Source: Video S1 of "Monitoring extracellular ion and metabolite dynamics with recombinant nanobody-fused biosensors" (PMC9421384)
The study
The authors fuse FRET biosensors for potassium, pH or glucose to nanobodies, purify them from bacteria, attach them to the outside of living cells, and test them as reporters of the extracellular fluid.

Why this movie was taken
It is a test of the potassium sensor SPOT-Nb-GEPII 1.0. HEK293 cells transiently transfected to display a GPI-anchored SPOT-tag on the plasma membrane were incubated with the sensor, washed, and perfused with buffers of different K+ concentration (0 to 100 mM); the buffer in use is printed at top left. Live widefield fluorescence, 40x oil objective, single panel. Each frame is a pseudo-coloured ratio image, FRET emission divided by CFP emission: blue is set as a low ratio (low K+), red/white as a high ratio (high K+). The clock is printed at bottom left (min:s), running from 00:00 to 21:15, about 5 s per frame. Scale bar 20 µm.

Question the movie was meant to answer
Does the ratio signal of the surface-bound sensor change when the buffer K+ is changed, and if so how, how quickly, and where on the cells?

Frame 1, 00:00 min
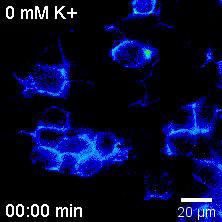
These HEK293 cells carry a potassium sensor on their outer face: a GPI lipid anchor holds a SPOT-tag in the outer leaflet of the plasma membrane, and the nanobody part of SPOT-Nb-GEPII 1.0 grips that tag. The GEPII part is built around a bacterial K+-binding protein flanked by CFP and a yellow FRET acceptor. From other work, K+ binding folds this protein so that the fluorophores come together and FRET rises. Binding is reversible, so the ratio should follow the K+ in the fluid bathing the cells. Changing the buffer will test that.

Now, in 0 mM K+, most of the sensor is probably K+-free, as the ratio is low in nearly all cells. Sensor outlines the cells and their thin processes, while most interiors are dim. Cytosol normally holds well over 100 mM K+, so the low reading fits a sensor facing outward. Cell–cell contacts in the clusters read slightly higher; K+ leaking from cells could linger in these clefts, but two stacked sensor-bearing membranes could also contribute if the display is weighted by intensity. One cell has a distinctly higher-ratio spot at one pole, perhaps endocytosed or aggregated sensor; its response to K+ should help tell whether it is still exposed to buffer.

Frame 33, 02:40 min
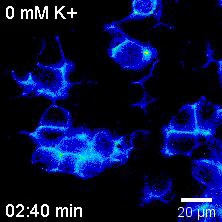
The cells stay in 0 mM K+, and the sensor stays mostly in its low-ratio, presumably K+-free state. This is the baseline, but it is not perfectly flat: the ratio creeps up over the 160 s, fastest in the first minute and more slowly after. Contacts within the large cluster, the polar spot, cell bodies and free edges all share the creep; the right-hand group's contacts gain least. External K+ is needed to run the Na+/K+-ATPase, so cells in K+-free buffer recapture no leaked K+, and some could collect in the clefts. But clefts are not favoured, and buffer washes the free edges and thin processes freely. A slow drift, such as faster bleaching of CFP than of its acceptor, or a change in focus, therefore probably contributes as much as K+. The real K+ response will have to exceed this creep.

The cells are also alive and mechanically active: in the right-hand group, a contact that bowed at first gradually straightens, perhaps as tension or pressure evens out between neighbours.

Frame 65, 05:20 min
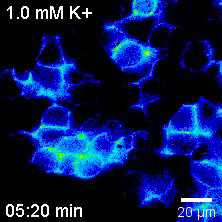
The surface sensor starts to bind K+ at the lowest dose offered. The label turns to 0.3 mM at 03:05, the ratio starts up at about 03:15, and a small but clear step is mostly over by 03:35, before a slow creep resumes. The step is several times faster than the 0 mM creep, so drift is unlikely to cause it. By 05:20, 15 s after the label turns to 1.0 mM, a second rise is just beginning. From other work, GEPII 1.0 is half-saturated near 0.4 mM K+ in solution (PMC5681659) but near 3.5 mM when tethered to cell surfaces by another linker (PMC8630794), so most of this pool should still be K+-free, and most membranes do stay low. Published rate constants predict binding settles within 1-2 s (PMC5681659), so solution exchange probably sets the pace.

The rise is not confined to clefts. Free edges and thin processes join in, and weakly labelled cells gain outlines, which argues against trapped K+ as the main cause. Contacts and strongly labelled spots read highest, perhaps from stacked membrane. The polar spot gains about as much as the contacts, so at least part of its sensor probably faces the buffer.

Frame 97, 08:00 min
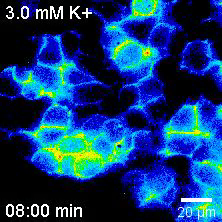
The surface sensor is now clearly following the buffer: more of its pool binds K+ and shifts into the high-FRET form. The 1.0 mM step, just starting at 05:20, is mostly complete by 05:35-05:40, and the ratio then only creeps up for the next minute and a half. It has barely moved at 07:05, when the buffer is already labelled 3.0 mM, but turns up at 07:20, is most of the way by 07:40, and climbs only a little more by 08:00. Two near-plateaus, each ended by a step 10-15 s after a label change, are hard to explain by steady drift, and the lag probably reflects solution reaching the cells rather than binding.

Free edges, processes and contacts start rising within about 5 s of one another, so K+ probably enters the clefts within seconds. Cells that were almost invisible gain outlines, while contacts and strongly labelled cells read highest. Since all share one buffer, that suggests differences in sensor amount against background more than in local K+.

The polar spot steps up with its neighbours, again as expected if at least part of its signal comes from exposed membrane.

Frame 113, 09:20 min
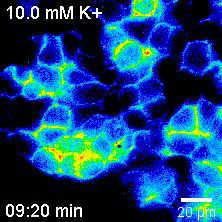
The surface sensor has settled near equilibrium with 3.0 mM K+, with binding and release roughly balanced. Free edges, processes and contacts only creep up from 08:00 to 08:55, far more slowly than in the step before. A hold after the jump is what reversible binding predicts, and it again argues against drift as the main driver.

The label reads 10.0 mM by 09:05. Nothing moves for about 10 s, but by 09:20 contacts, processes and weakly labelled cells are all just starting to rise. The lag of 10-15 s matches the earlier changes and probably reflects the new buffer reaching the cells. That the sensor responds at all shows that it still had K+-free sites at 3.0 mM.

The cells keep shifting: in the large cluster, the lower cell's ring-like outline gradually fades along its outer side and neighbouring borders blur. The field as a whole does not move, so this is probably local movement of these cells relative to focus, and brighter patches there are weak evidence for local K+. The right-hand group's straight contacts persist.

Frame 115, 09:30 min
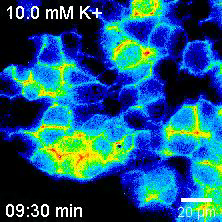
The surface sensor now takes up more K+ as the 10 mM buffer reaches the cells, and its ratio climbs steeply over these 10 s. The rise just under way at 09:20 is already large by 09:25 and larger by 09:30, when most membranes are more than halfway through the fast phase. It began 10-15 s after the label changed, then took only seconds, as expected if a front of new solution arrives late and the sensor follows it closely. Binding is probably fast, with buffer exchange setting the pace, and the step is not over.

Free edges, thin processes and contacts rise together within the 5 s sampling, and the cluster's contacts, if anything, run slightly ahead, so K+ probably enters the clefts within seconds. Weakly labelled cells between the clusters gain outlines, and cell bodies rise, probably from membrane above and below focus. The polar spot climbs with its neighbours, again favouring exposed sensor. Cell shapes barely change over these 10 s, so movement is unlikely to explain so general a rise.

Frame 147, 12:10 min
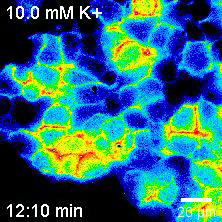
The surface sensor finishes the fast part of its 10 mM step and then keeps gaining FRET slowly. Nearly every membrane gains ratio between 09:30 and 09:45, so the step was indeed still under way. From 09:55 to 12:10 in the same buffer, the ratio climbs on at a falling pace, adding about a quarter of the step on the display scale, most visibly over cell bodies and at the right-hand group's contacts. The fast phase fits K+ arriving and filling free sites. The tail is steeper than the creep in 0 or 3.0 mM K+ and slows with time, so the last of the solution exchange or another slow relaxation after the step is likelier than steady drift alone; a display that stretches high ratios could exaggerate it.

The polar spot reads near the top of the scale, but only its centre touches the ceiling, so it can still report more K+ binding. Weakly labelled cells rise too but stay far below their neighbours after minutes in shared buffer, which again points to sensor amount against background rather than local K+. Whether the sensor is near saturation needs a higher dose to test.

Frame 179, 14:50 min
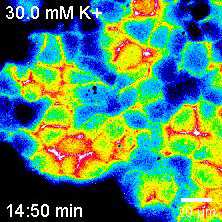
The surface sensor still had free K+ sites at 10 mM, because 30 mM drives another broad rise in FRET. In 10 mM the slow tail continues from 12:10, though at a lower rate. The ratio has not stepped at 13:05 with the label already at 30 mM, turns up at 13:20, rises steeply to about 13:45, then climbs more slowly to 14:50. That again fits delayed solution arrival followed by a slow approach to a new binding balance.

Contacts, free edges, cell bodies and weakly labelled cells all rise while cell shapes hold. So large a step is surprising even for tethered sensor half-saturated near 3.5 mM (PMC8630794): this form may bind K+ more weakly still, or the display may stretch high ratios. Any replacement of Na+ is an unlikely cause, since Na+ from 0 to 150 mM does not significantly change the K+ response of GEPII 1.0 (PMC5681659). Parts of several contacts and of the polar spot now clip at the top of the scale, so dimmer membranes are the better test of saturation.

Raised external K+ should also depolarise these cells, but this sensor cannot report voltage.

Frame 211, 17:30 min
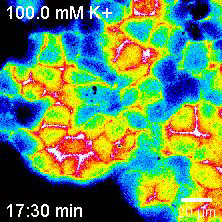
The surface sensor still has K+-free sites to fill at 30 mM, because the 100 mM buffer drives another broad rise in FRET. From 14:50 to 17:05 the ratio creeps up ever more slowly, and the cells look much the same at 17:05, when the label already reads 100 mM. The ratio turns up at about 17:25, and by 17:30 contacts, free edges and cell bodies have risen together, after much the same delay as before.

Many contacts and the polar spot clip, but membranes still within range also gain, including those of weakly labelled cells. That again suggests that this tethered form binds K+ more weakly than the millimolar values reported elsewhere, or that the display exaggerates small changes at high ratio. The darkest cells, probably with little sensor, change least in absolute terms, as expected if the signal comes from tethered sensor. The step may be unfinished, so saturation remains open.

Cell outlines hold, with no obvious swelling so far despite the high K+.

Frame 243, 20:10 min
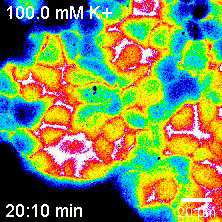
The surface sensor completes the fast part of its 100 mM step and then keeps gaining FRET slowly. The steepest rise comes by 17:55, so the step was indeed unfinished. Contacts, cell bodies and weakly labelled cells then climb more gradually, adding over a third of the step, until about 19:35; from there to 20:10 the ratio is nearly flat.

The fast phase fits arriving K+ filling free sites. The tail is less certain: at over a minute and a half, it is far too long for simple binding, which should settle within a second or two from published rate constants (PMC5681659). Slow final solution exchange could explain it, while steady drift fits less well because the tail stops. Saturation stays unproven, since a level signal means only that binding and release balance.

The darkest cells between the clusters brighten further, so they probably carry a little sensor or collect out-of-focus light from their neighbours. In the large cluster, contacts seem to thicken and the central cell's interior to shrink, but this is mostly more of the signal clipping. Cell outlines hold, so any swelling from K+ and Cl− uptake is too small to see here.

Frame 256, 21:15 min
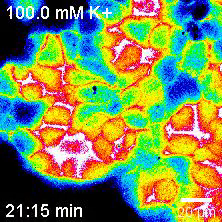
The surface sensor remains close to a binding balance with 100 mM K+. Over these 65 s, contacts, free edges, cell bodies and weakly labelled cells hold their ratio, with only frame-to-frame flicker, extending the plateau that began at about 19:35. So lasting a hold after the slow tail fits the end of solution exchange better than steady drift. Clipped contacts cannot show further gains, but the dimmer membranes can, and they stay flat too.

A level signal means binding and release are balanced, not that every site is filled; only a higher dose could show saturation. The movie ends without K+ washout, so it shows graded, upward responses across the surface but does not test whether the sensor lets K+ go. In other work, GEPII 1.0 tethered to cell surfaces by another linker does respond reversibly (PMC8630794).

Cell outlines and contacts persist after about four minutes labelled 100 mM, with no obvious rounding or detachment. The cells are probably strongly depolarised, but nothing here measures that.

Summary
These HEK293 cells hold a potassium sensor on their outer face, gripped through a GPI-anchored SPOT-tag. From other work, K+ binding folds the sensor's bacterial K+-binding protein, bringing CFP and its FRET acceptor together. In 0 mM K+ the ratio stays low but creeps up (00:00-02:40), from drift, leaked K+ or both. It then steps up at every dose: 0.3 mM (03:15-03:35), 1.0 mM (05:15-05:35), 3.0 mM (07:20-07:40), 10 mM (09:20-09:45), 30 mM (13:20-13:45) and 100 mM (17:25-17:55). Each step starts 10-20 s after the label change, probably when the new solution arrives, and then slows as binding and release balance. From 10 mM up, slow tails carry a quarter or more of the displayed rise. Contacts, free edges, processes and cell bodies rise together, the bodies probably through membrane above and below focus. In 100 mM the tail flattens at about 19:35 and the ratio holds to 21:15. Many contacts clip at the top of the scale, while the cells keep their outlines and attachments.

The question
Yes: the ratio rises with every increase in K+ from 0.3 to 100 mM. Near-plateaus such as 05:45-07:15 and 08:00-09:10, each followed by a step, make drift alone unlikely. The fast phase takes roughly 20-30 s once it begins. Published rate constants predict binding within 1-2 s (PMC5681659), so solution exchange probably sets that pace, and binding speed is not measured here. The rise covers essentially all sensor-bearing membrane and reads highest at contacts and the polar spot, even in the first frame. The movie answers direction and place clearly, but speed only partly. Without a washout it does not test reversibility, though surface-tethered GEPII 1.0 responds reversibly elsewhere (PMC8630794). Clipping, drift and an uncalibrated scale leave affinity and saturation open.

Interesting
1. The tethered sensor still responds between 30 and 100 mM, although GEPII 1.0 is half-saturated near 0.4 mM in solution (PMC5681659) and near 3.5 mM on cell surfaces (PMC8630794). Sure of the response, less of the cause: tethering may weaken binding further, or the display may stretch high ratios. Na+ replacement is unlikely, as Na+ did not significantly change the K+ response (PMC5681659). Compare tethered and soluble sensor in the same buffers, with a calibrated scale, washout and higher doses.

2. Neighbouring cells in one buffer keep very different ratios to the end. Background or display weighting is likely, and the same pattern of bright contacts and dim neighbours appears in this study's pH and glucose movies, so it is not specific to K+. FRET between crowded sensors, proposed to raise the basal ratio of surface-bound GEPII 1.0 (PMC8630794), could add a true dependence on sensor amount; differences in local K+ are less likely. Plot background-corrected ratio against CFP per cell, with untransfected cells and a K+-insensitive sensor as controls.

3. Contacts rise with free edges within 5 s at the 10 mM step, so K+ probably enters clefts quickly. Moderately sure, since widefield light mixes membranes and bulk exchange is slow. Use fast confocal imaging with rapid solution switching, and block the Na+/K+-ATPase with ouabain to see whether leaked K+ collects there.

